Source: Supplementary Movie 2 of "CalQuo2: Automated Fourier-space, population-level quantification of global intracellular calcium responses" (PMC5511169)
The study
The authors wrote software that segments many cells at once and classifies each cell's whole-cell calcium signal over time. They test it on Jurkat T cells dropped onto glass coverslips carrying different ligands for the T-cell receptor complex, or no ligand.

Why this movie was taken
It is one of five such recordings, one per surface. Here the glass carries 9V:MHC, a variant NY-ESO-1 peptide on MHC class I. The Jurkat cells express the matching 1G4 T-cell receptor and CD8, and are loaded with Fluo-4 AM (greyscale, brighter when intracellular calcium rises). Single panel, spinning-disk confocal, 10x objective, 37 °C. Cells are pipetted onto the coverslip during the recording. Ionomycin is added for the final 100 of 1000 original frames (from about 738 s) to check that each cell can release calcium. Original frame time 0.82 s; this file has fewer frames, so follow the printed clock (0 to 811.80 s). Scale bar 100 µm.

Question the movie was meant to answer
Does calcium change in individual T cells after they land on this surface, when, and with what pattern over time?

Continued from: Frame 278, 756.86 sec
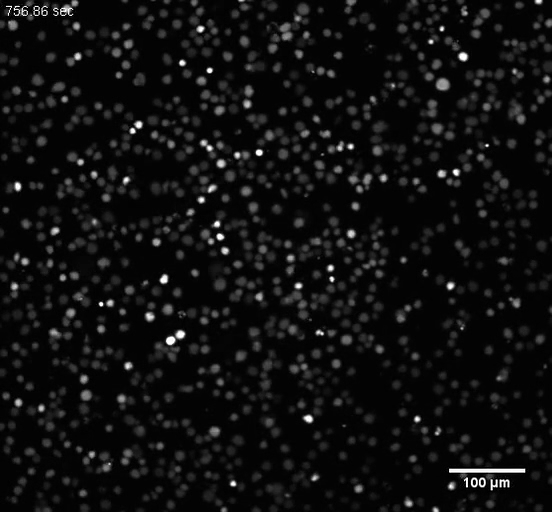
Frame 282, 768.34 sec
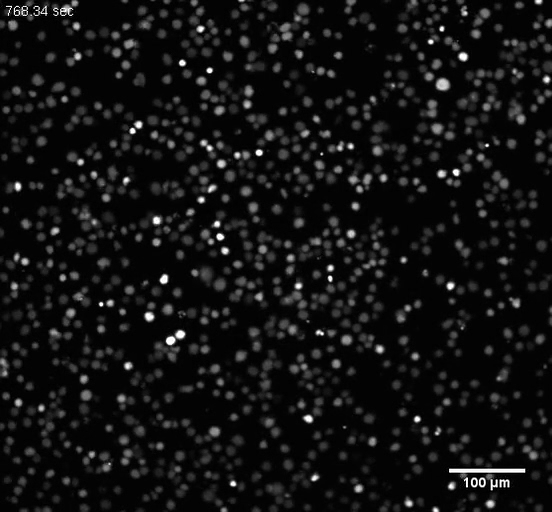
The T-cell layer keeps raising its calcium and the response now reaches the whole field. Measured from the level after the shared step at 751.12 s, the typical right-hand cell goes from almost no gain at 756.86 s to about 40% at 768.34 s, the central cells reach about 45% and the left-hand cells about 55%. The side reached last is therefore catching up, as expected if ionomycin is still mixing across the drop, and the slowing rise on the left suggests that calcium leak there is coming into balance with pump clearance. The gain per cell is modest, so the effective dose may be low.

Individual cells still differ. One already visible cell right of centre strengthens by about 762 s and stays up. Another bright body on the left is a newcomer: its place is empty at 759.32 s, it is an indistinct patch at 762.60 s and bright and compact by 765.06 s. It is probably a suspended cell settling and should not be counted as a responder.

A large blurred body near the centre from 759.32 s and a new cluster at the left edge are probably also suspended cells or debris stirred by the added liquid. Arrivals therefore add some bright bodies, but most of the rise is in cells that were already in place.

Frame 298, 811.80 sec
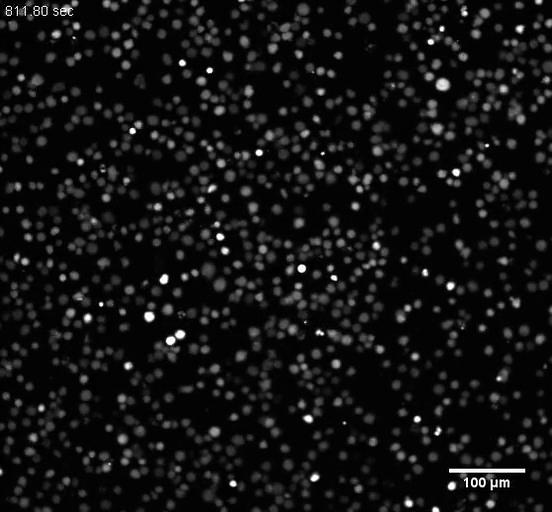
The T-cell layer completes its ionomycin rise and ends the recording on a raised plateau. The typical cell keeps gaining until about 780–785 s and then holds, at about 1.6 times its level just after the shared step at 751.12 s, and the left-to-right difference has nearly gone. Roughly four in five cells gain at least 30%, so most of the quiet cells were alive, dye-loaded and able to raise calcium. Yet among cells that answered the surface, the plateau is only about half the height of their first response, so ionomycin, or the calcium left in the stores, gives less than the receptor response did.

Individuals still diverge. One very bright central body appears at about 771–774 s where no cell was visible at 768.34 s, so it is probably a cell settling from above and not a late responder. The newcomer on the left drifts upward, is brightest at about 780 s and has dimmed by 811.80 s. About one cell in twenty loses a quarter of its signal by the end, probably because pumps recover or stores run down, though dye leaking through damaged membranes could look the same.

The positive control is thus useful but weak, and cells that stayed dim cannot be called incapable of responding. The compact bright cells again barely change.

Overall, these T cells answer 9V:MHC with staggered onsets, mostly a single prolonged rise and decay, then sparse transients with occasional repeats. Ligand dependence still rests on the no-ligand comparison.

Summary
The T cells turn contact with 9V:MHC into a calcium signal that each cell starts and ends on its own. From other work, 1G4 and CD8 engagement activates Lck, ZAP-70 and PLCγ1; IP3 then empties the ER, Orai1 lets calcium in, and pumps remove it. Fluo-4 reports only the net result.

No cells are in view at 0 s. They sweep in by 24.6 s and lie nearly still by about 36 s, while more keep settling for minutes. Dozens brighten by 59.86 s, and many more join by 85.28 s while early responders stay high. Decline overtakes recruitment after about 110 s. By 177.94 s most cells are dimmer, and by about 300–330 s the layer is largely quiet. Sparse transients then continue to about 744 s, in a few cells repeatedly, while the quiet cells slowly brighten by about a third. Ionomycin then raises calcium across the field from about 754 s, one side first, reaching a plateau by about 785 s.

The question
Yes, calcium changes in most individual cells after they reach this surface. About three quarters of roughly 1,000 tracked cells give a clear rise, and about nine in ten of these give just one. Half of the onsets fall between about 70 and 110–115 s, typically some 10 s after a cell first becomes visible, and the rise lasts about 60 s at half height (85.28, 177.94, 328.82 s). Some cells start minutes later.

The companion no-ligand recording shows that this pattern depends on the ligand but calcium activity as such does not. There, about half the cells rise in the first 5 minutes, later (median onset about 165 s against 84 s, some 90 s after first being visible), more briefly (about 33 s) and often repeatedly. So 9V:MHC brings an early, prompt, prolonged single response.

Limits remain: each surface is one recording, sinking into focus also brightens cells, and brightness steps shared by all cells at 68–74 s and 751 s are probably optical. The ionomycin rise is weaker here than on bare glass, so dim cells cannot be called non-responders.

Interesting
First, decline follows each cell's own onset. One latecomer is bright at 194–208 s and fading by 216 s while neighbours stay bright, and across responders the duration clusters tightly (middle half 52–71 s) although onsets spread over more than 100 s. This could reflect delayed PMCA activation or falling Orai1 entry. The timing is fairly secure, the cause is not. Inhibiting PMCA or Orai1 would test it.

Second, a few cells pulse again minutes after landing (for example, bright at 483.80 s, indistinct at 519.06 s, bright at 536.28 s), but such pulses are not a mark of antigen. After 300 s only about one cell in twenty pulses here, against more than half on bare glass. A strong first response might leave cells refractory, with stores or receptors run down. Confidence in the difference is good, in the reason low; replicate surfaces and measuring ER calcium would test it. One touching pair near the upper edge fires together at about 284, 340, 440, 573 and 689 s, unlike other neighbours. It could be coupled or newly divided; a dye-transfer test would help.

Third, compact cells that stay very bright are scattered through the layer by 639.60 s, and most were not bright at 177.94 s. Those below saturation gain almost nothing from ionomycin beyond the step shared by all cells, so saturation is not the whole explanation. They could be calcium-overloaded, dying cells, but heavy dye loading or late arrival could look the same. My confidence is low. A ratiometric calcium dye with propidium iodide and annexin V would separate these.

